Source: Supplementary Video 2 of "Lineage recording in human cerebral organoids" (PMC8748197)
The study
The authors develop ways to record cell lineage in cerebral organoids grown from human induced pluripotent stem cells (iPSCs): genetic barcodes plus inducible CRISPR scars read by sequencing, and long-term 3D light-sheet imaging in which single nuclei are followed over time.

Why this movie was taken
It belongs to the light-sheet part, covering the neuroectoderm-to-neuroepithelium stage. Organoids contained about 5% iPSCs with nuclei labelled by FUS-mEGFP; other cells are unlabelled or carry a membrane marker (mTagRFP-T-CAAX). The embryoid body sits in Matrigel in neural-induction medium. This file is a single greyscale panel, most likely the nuclear FUS-mEGFP signal (bright = labelled nucleus); unlabelled cells are not visible. Stacks were taken every 30 min (150 z steps, 2 µm apart). The printed clock runs from 00:00 to 05:30, read as hours:minutes. The scale bar has no printed length (100 µm in the related figures; not confirmed here). The caption gives only the video number, so whether this is one plane or a projection, and which part of the recording it covers, is unsure.

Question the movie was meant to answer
What do individual labelled nuclei do from one time point to the next, in position, shape and number, and can each be followed?

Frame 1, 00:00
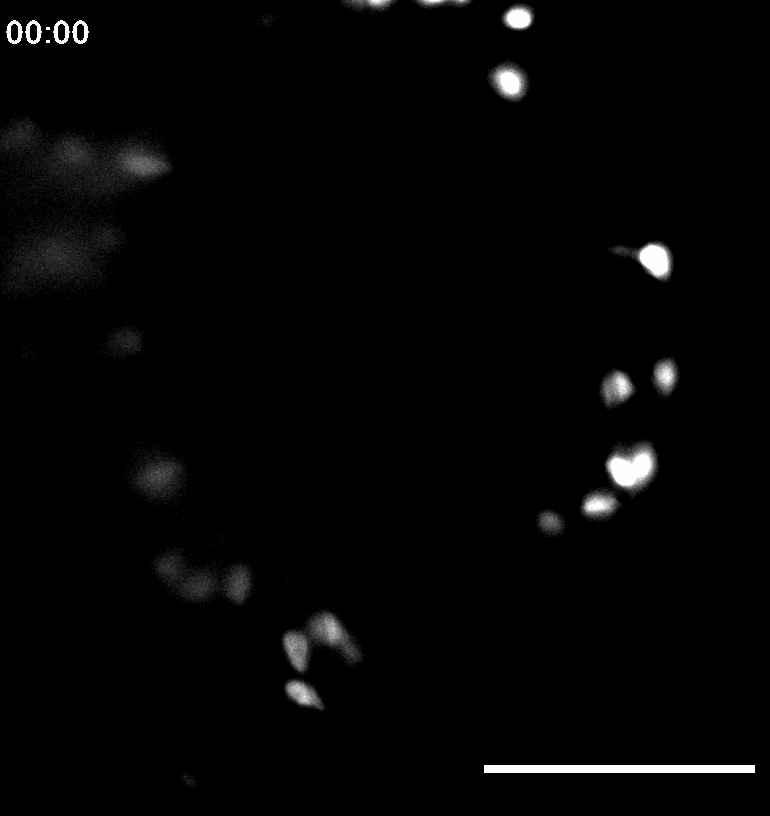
This is a human iPSC-derived embryoid body turning into neuroepithelium, in which cells polarise and elongate into a pseudostratified sheet. In neuroepithelia generally, each nucleus shuttles between the basal and apical surfaces with the cell cycle and divides at the apical side, and daughters that stay close build local clones. FUS is a mainly nuclear RNA-binding protein, so FUS-mEGFP reports nuclear position and shape, and its spread through the cell after nuclear envelope breakdown should help reveal mitosis. With only about 5% of cells labelled, the experiment asks whether nuclei remain separable enough to link mothers to daughters at 30 min intervals.

At the start, labelled nuclei lie singly or in small groups along a broad arc. The dark region it encloses could be unlabelled tissue or a lumen, so apical and basal cannot be assigned yet. Most nuclei are smooth ovals and some taper, fitting interphase cells squeezed among unseen neighbours. One very bright cell sends a thin, faint extension toward the interior, probably FUS-mEGFP in a cell process. Below it along the arc, two bright lobes touch: possibly sisters, possibly chance neighbours. The dim, blurred nuclei on the opposite flank probably reflect depth or scattering as much as lower expression.

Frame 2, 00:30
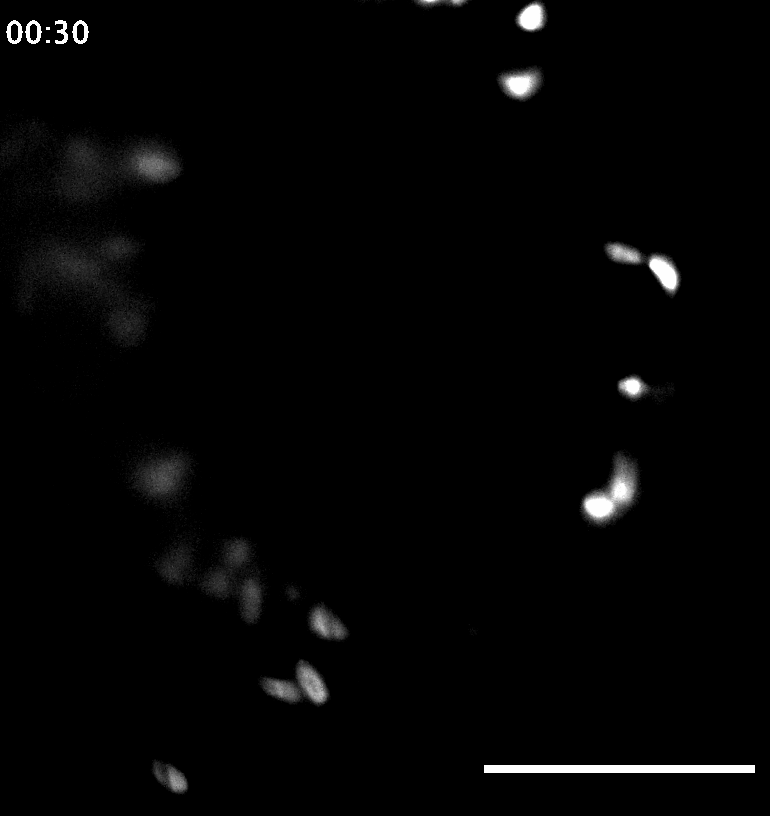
Labelled nuclei reshape and shift by roughly a nuclear length within 30 min while staying along the arc, as expected of soft nuclei moving in a crowded, proliferating epithelium. The very bright nucleus has narrowed and bent, and a separate oval nucleus now occupies the site of its faint extension. I would therefore revise the process reading: the extension was probably the edge of this second nucleus. A division is possible, but the pair's unequal brightness and the lack of a visible mitotic figure give it little support.

Below, the outer of two nuclei has faded to a trace, and the inner position holds a smaller, brighter one, perhaps compacted or seen at another depth. The touching lobes and their neighbour have become one rounded and one elongated nucleus, so their sister relationship remains unresolved. Nuclei vanish here while another brightens on the lower flank, which suggests movement through a thin optical section rather than loss or birth. Some links are already ambiguous at this interval.

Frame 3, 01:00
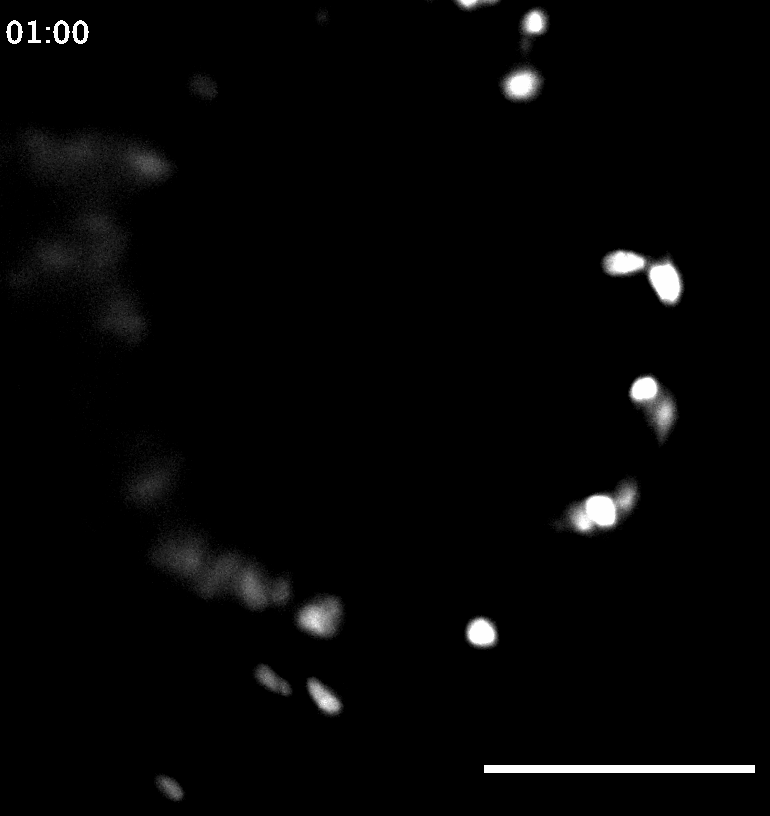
Labelled nuclei keep jostling within the epithelium, and several change depth as well as position. Beside the small bright nucleus, the outer neighbour that had faded to a trace is visible again as a dimmer, tapered body, supporting displacement rather than loss. An isolated round nucleus now shines where only a faint speck lay before, so it most likely moved into view. Its rounding could also fit a cell nearing mitosis, but FUS-mEGFP shows no clear spread or chromosome figure.

The lower pair has become a cluster of three: a bright round nucleus flanked by two dimmer ones. Division is possible, but the unequal bodies fit an incoming neighbour at least as well. In the pair above, the inner nucleus has brightened to near its partner's level, so my earlier argument against sisters from unequal brightness was weak. On the lower flank, two touching nuclei have separated while keeping their elongated shapes, showing that contact alone cannot establish kinship.

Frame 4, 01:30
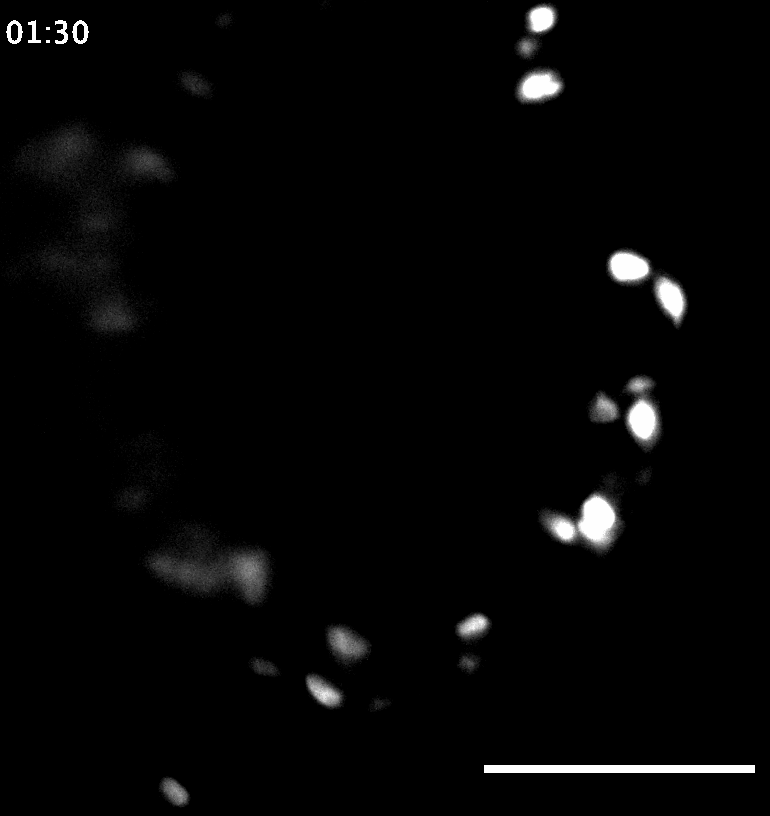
Labelled nuclei move independently rather than drifting with the whole organoid: on the lower flank two outlying elongated nuclei stay almost in place, while a nearby nucleus shifts by about its own length and smooths from a lobed to an oval outline. Crowding by unseen neighbours and interkinetic migration could both produce this, but without a known apical side the frames cannot separate them.

The isolated round nucleus is now smaller, dimmer and elongated. A faint new body lies just outside it, but it shows less than a fifth of the nucleus's area and is far dimmer, so it is more likely a neighbour grazed by the section than a daughter, and my suggestion that the nucleus was nearing mitosis loses support. In the cluster of three, the inner nucleus has pulled away and the bright central one has become a larger, two-lobed body. The outer one may now overlap it, and division is possible but unproven.

Just above, a large bright nucleus lies closer to the earlier site of the outer, dimmer nucleus, with dim bodies above and inward, so at least one link is ambiguous. The next pair up stays traceable as a gap opens between its members.

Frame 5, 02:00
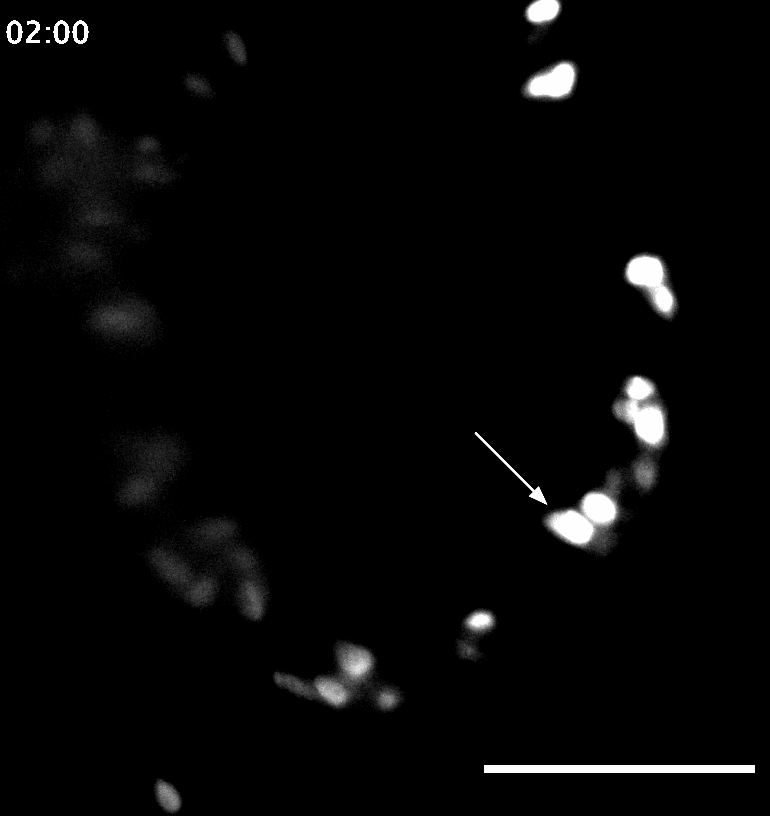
Labelled nuclei keep changing depth and packing, and the authors' arrow now singles out the inner nucleus of the lower cluster as one to follow. It has become much larger and brighter, keeps its inward taper and now presses against its round neighbour. Real nuclear growth that large is unlikely in 30 min, so it more probably moved into the imaged depth, though it may have taken up part of the former two-lobed body. That body is now one compact oval with a dim remnant on its outer side, which favours overlapping nuclei over a division there. No mitotic figure is visible, so the arrow alone does not show that this cell is dividing.

The next group up tightens as its dim members brighten and close in, and the pair above touches again, so its gap was transient. On the opposite flank, a blurred mass resolves into several elongated nuclei, so it was a group of labelled cells, whose kinship remains unknown.

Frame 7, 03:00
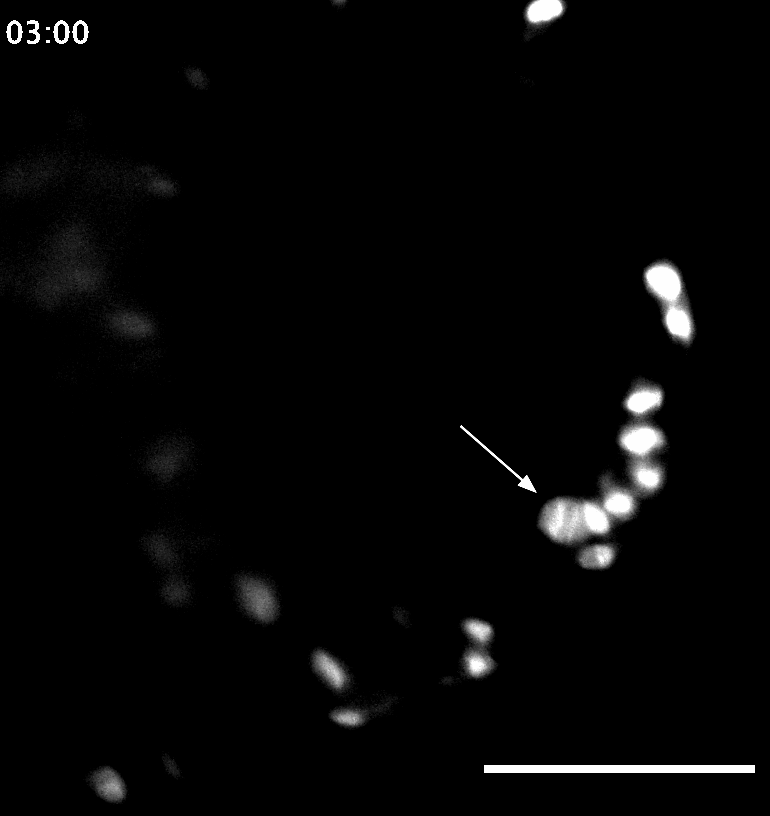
The arrowed cell has probably entered mitosis. Its compact, tapered nucleus has given way to a larger, rounder and dimmer body, as expected when the nuclear envelope breaks down and FUS-mEGFP spreads through a rounded cell. The change cannot be timed closely: the picture stamped 02:30 repeats the 02:00 picture, so the step could span 30 or 60 min and mitotic entry itself is not shown. Darker bands, only about a fifth to a third below the stripe beside them, cross the body. They may be aligned or just-separating chromosomes that exclude FUS, but without a DNA marker I cannot call metaphase or anaphase, and no separated daughters are visible. The large nucleus at 02:00 may therefore have been late interphase or early mitotic, so I leaned too heavily on a change of depth.

This cell rounds at the inner edge of the arc. Neuroepithelial cells usually divide apically, and no labelled nucleus has appeared within the central enclosed region so far, so that region is probably a lumen with the apical surface facing it. In other Matrigel-grown brain organoids apical markers line the lumen (PMC12390842). One cell is still weak evidence.

Its neighbours have spread into a chain of distinct nuclei, probably by local rearrangement and depth changes; their number alone does not show new births. The pair above remains traceable as it stretches apart.

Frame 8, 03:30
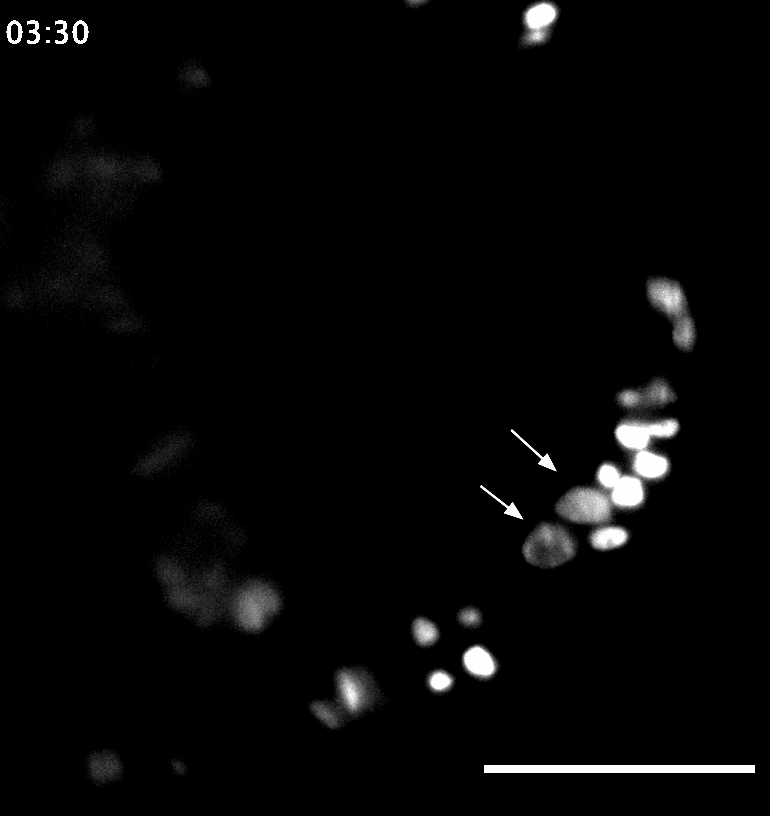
The arrowed cell has very probably divided. Two large, dim bodies, each marked by the authors, now flank its former position, with their midpoint close to where the mother lay. Both are much dimmer than interphase neighbours, as expected if FUS-mEGFP is still spread through whole daughter cells before nuclear import is complete. The lower one has a dark interior within a brighter periphery, possibly chromatin still excluding FUS; the upper is more even. The stripes at 03:00 may thus have been late metaphase or anaphase. One caution is that each daughter appears nearly as large as the mother, so the section may have cut her off-centre, and a second cell entering view is not strictly excluded.

The daughters lie side by side along the inner edge of the arc, consistent with division within the epithelial plane and with an inward apical side.

The lower pair has become four nuclei, but the two additions lie near earlier faint specks, favouring depth changes over births.

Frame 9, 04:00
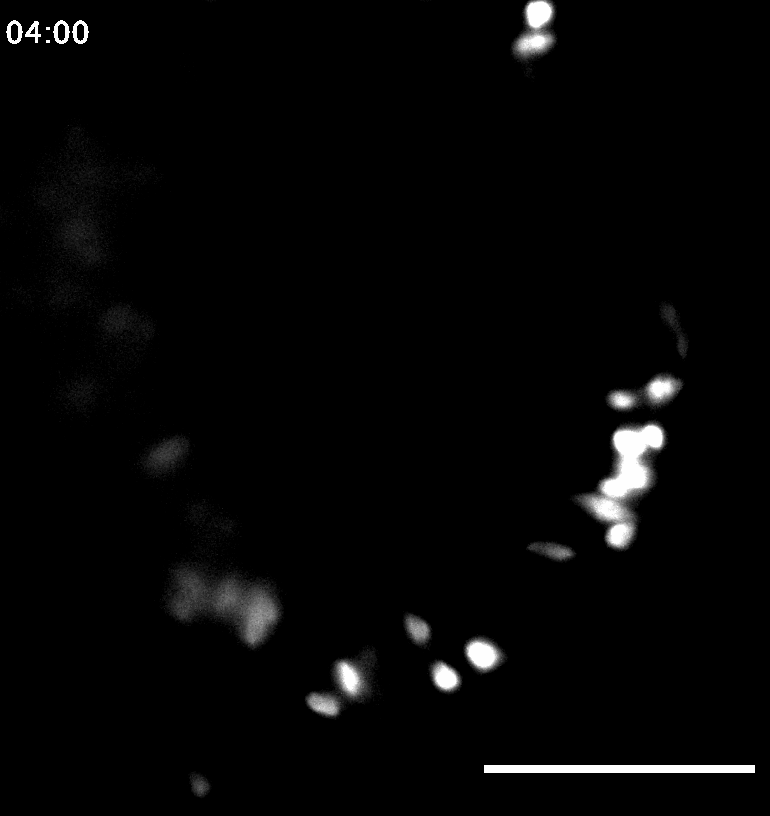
The two presumed daughters are probably leaving mitosis and rebuilding interphase nuclei. Each large, dim body has been replaced, at nearly the same site, by a narrower, tapered one. This fits FUS-mEGFP returning from the whole cell into a re-formed nucleus, and their shared timing strengthens the case that they are sisters. The upper has also brightened, as import predicts. The lower is a thin, still dim sliver, so its import may lag, or the section may only graze it.

Both nuclei now point toward the enclosed region, as in cells elongating along the apicobasal axis. The upper has moved outward by less than its length, perhaps starting a basal return, while the lower has barely moved, so the sisters are already separating. The arrows are gone, and these links rest on position.

One of the four lower nuclei has vanished and the pair far above has faded, consistent with movement in depth.

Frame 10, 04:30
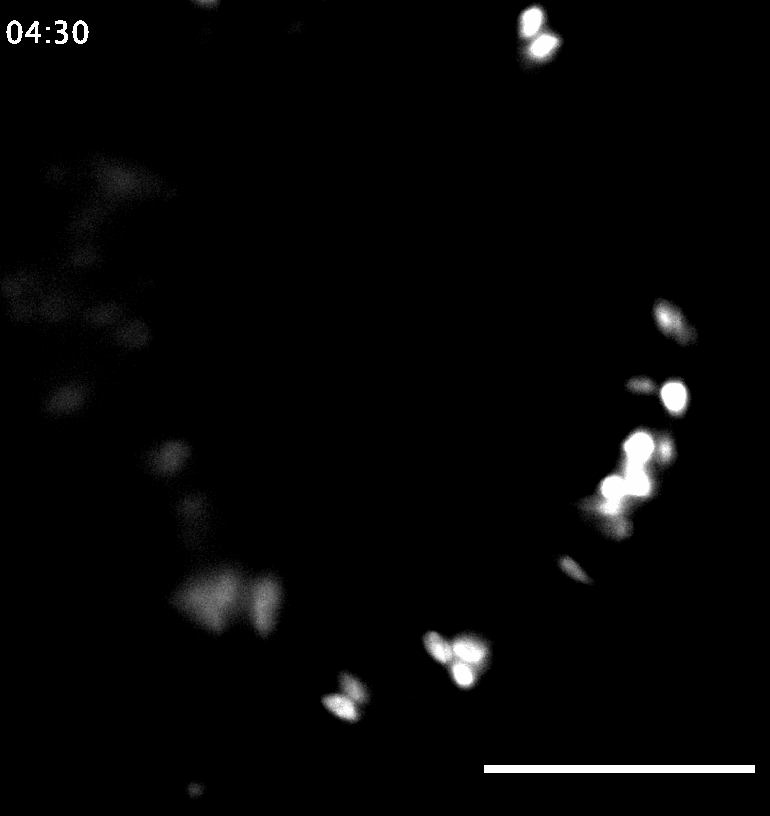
The presumed lower sister now appears to be leaving the inner edge, the direction expected if newborn neuroepithelial nuclei return basally after an apical division. It has moved outward by somewhat over half its length, while its long axis has tilted and its thin tail now points outward. Several neighbours shifted sideways too, so part of this may be tissue drift, and active migration and crowding cannot be told apart. The flipped taper also weakens my use of nuclear pointing as evidence of polarity at 04:00. The nucleus stays dim an hour after the probable division, so delayed FUS-mEGFP import alone now looks less likely than grazing by the section.

The upper sister can no longer be followed securely: a faint inward taper and a brighter spot remain beneath the bright chain, probably overlapping nuclei.

Farther along the arc, three separate nuclei have gathered into a tight triplet, so proximity need not mean kinship. The faded pair far above has brightened into one uneven body, supporting movement in depth.

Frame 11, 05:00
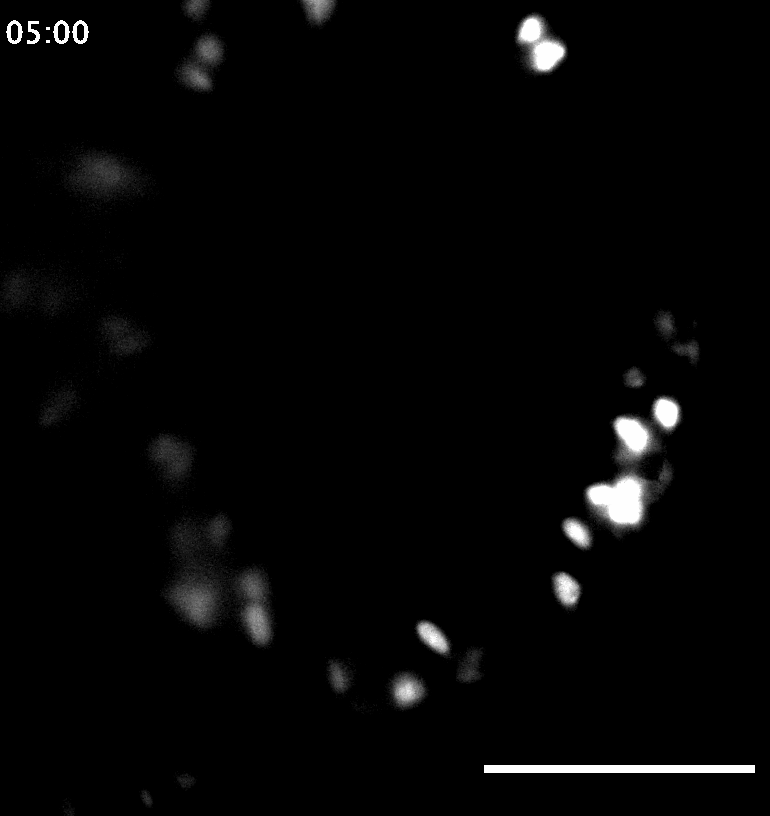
The sisters may now both be back in interphase, but their identities are less certain. Two smooth, compact ovals of similar brightness lie along the inner part of the arc, where only the dim sliver stood clear before. The lower oval is the nearest match for the presumed lower sister; the upper may be the other sister emerging from beneath the bright chain. Their matched signal 90 min after division fits completed FUS-mEGFP import, though better centring in the section would also brighten both. The links could be swapped, or one oval could be a newcomer, and neither shows a clear further basal return.

The chain has split, with one nucleus drawn away from a fused group. Beside the gap, a faint crescent borders a dark, rounded space: possibly a mitotic cell, or just an unlabelled neighbour.

The triplet has dispersed, confirming its closeness was temporary. Farther up the arc, one nucleus has become two dim fragments; depth change, division and death all remain possible.

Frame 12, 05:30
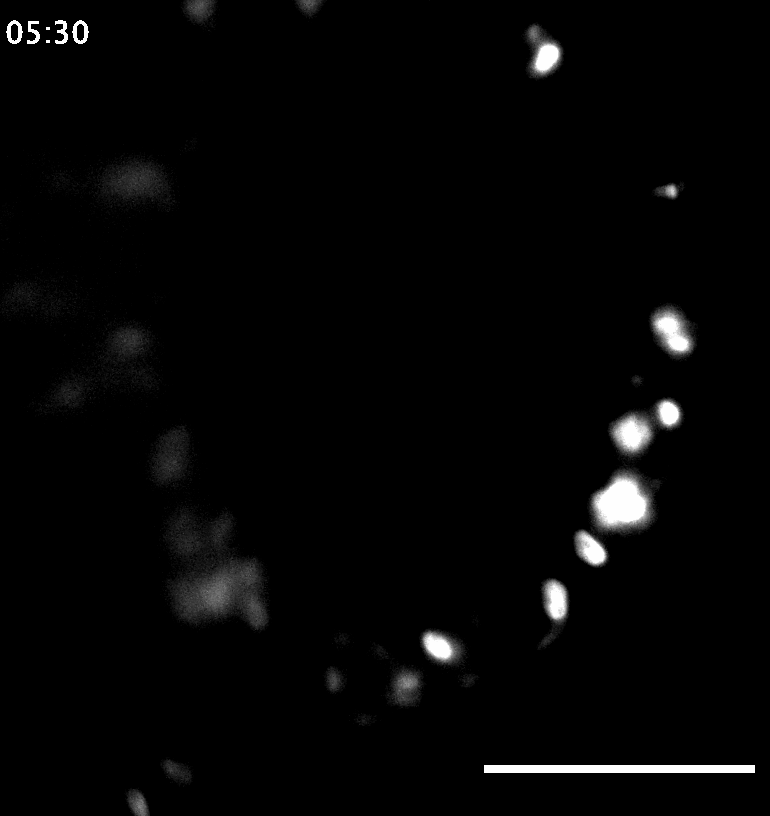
The two presumed sisters keep separate interphase nuclei and now move differently. The upper oval shifts outward by roughly two-thirds of its length, consistent with basal return. The lower slides along the arc and elongates, so there is no shared basal migration. A thin, curved, faint extension leaves the outer end of the lower nucleus and then bends along the arc, toward the side the nucleus is moving to, so it leads the nucleus rather than trailing behind it. It may be FUS-mEGFP in a process or a drawn-out nuclear tip, perhaps squeezing between unseen neighbours, though a grazed neighbour could look similar. It recalls the outward tail at 04:30, but its bend makes it only weak support for this nucleus being the lower sister and leaves a basal process uncertain.

In the chain, the faint crescent has almost gone without leaving a mitotic figure, so a dividing cell there loses support. The nucleus above has rounded, but nothing shows that it is entering mitosis.

Farther up, the two dim fragments have become a bright, touching pair. That makes death unlikely and favours movement into the imaged depth, while kinship stays open. One likely division is traceable here, but its daughters' later identities remain provisional.

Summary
A labelled subset of cells in this embryoid body, most likely epithelial progenitors, packs soft, mobile nuclei along an arc as the tissue becomes neuroepithelium. Between 00:00 and 02:00 they shift by up to about a nuclear length per interval, reshape, and probably enter and leave the imaged depth. Crowding and cell-cycle-linked migration could both drive this.

At 02:00 one inner nucleus enlarges and is arrowed. The picture stamped 02:30 repeats the 02:00 one, so mitotic entry is not shown. By 03:00 the nucleus is a large, round, dim, faintly banded body, as expected if the nuclear envelope has broken down, FUS-mEGFP has spread through the cell and chromosomes exclude it. Two large, dim bodies flank its site at 03:30. By 04:00 each is narrower and the upper is brighter, consistent with nuclear re-formation and import. Two compact ovals, provisionally the sisters, lie nearby from 05:00 and differ in movement by 05:30.

No labelled nucleus ever appears within the central enclosed region, and another movie of this study shows thin rims of labelled nuclei around dark cavities, so it is probably a lumen. Mitosis at its edge fits an inward apical side, as in other Matrigel-grown brain organoids (PMC12390842), but one division cannot establish it.

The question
The movie answers partly. Labelled nuclei move individually, change between oval, tapered and rounded shapes, and vary in visible number without proven loss; some apparent gains are probably depth changes. Sparse labelling makes one mother-to-daughter link convincing: 02:00, 03:00 and 03:30, with nuclear re-formation supported at 04:00. Its first step has no independent 30 min sample. Isolated nuclei and the pair high on the arc can be followed for several intervals. Not every nucleus can: the lower cluster is ambiguous at 01:30, the upper sister is lost at 04:30, and both identities at 05:00–05:30 are provisional. Full 3D stacks may resolve these links; this view cannot.

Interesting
First, the bands at 03:00 run obliquely to the inner edge, whereas the daughters lie along it at 03:30. If the bands are chromosomes, the spindle would have had to turn by roughly 55 degrees within the plane, or the section may mislead. My confidence is low because the bands are shallow. Chromatin and spindle markers imaged every few minutes, with an apical marker such as ZO-1, would test this.

Second, the presumed sisters diverge: by 05:30 the upper shifts outward while the lower slides along the arc. This may need no special cause, since in zebrafish retina nuclear movement is largely stochastic except around mitosis (PMC2791877); unequal inheritance of a basal process or local crowding could also contribute. My confidence is low because identities may be swapped. Membrane labelling with full 3D tracking, then actomyosin or microtubule inhibition, could separate active from passive movement.

Third, close contacts form and dissolve quickly; the triplet at 04:30 has dispersed by 05:00. Neighbours may therefore be poor evidence of kinship, even in young tissue. I am fairly sure contact is transient in this view, less sure cells truly exchange neighbours. Multicolour clonal labelling with 3D membrane imaging would test it.

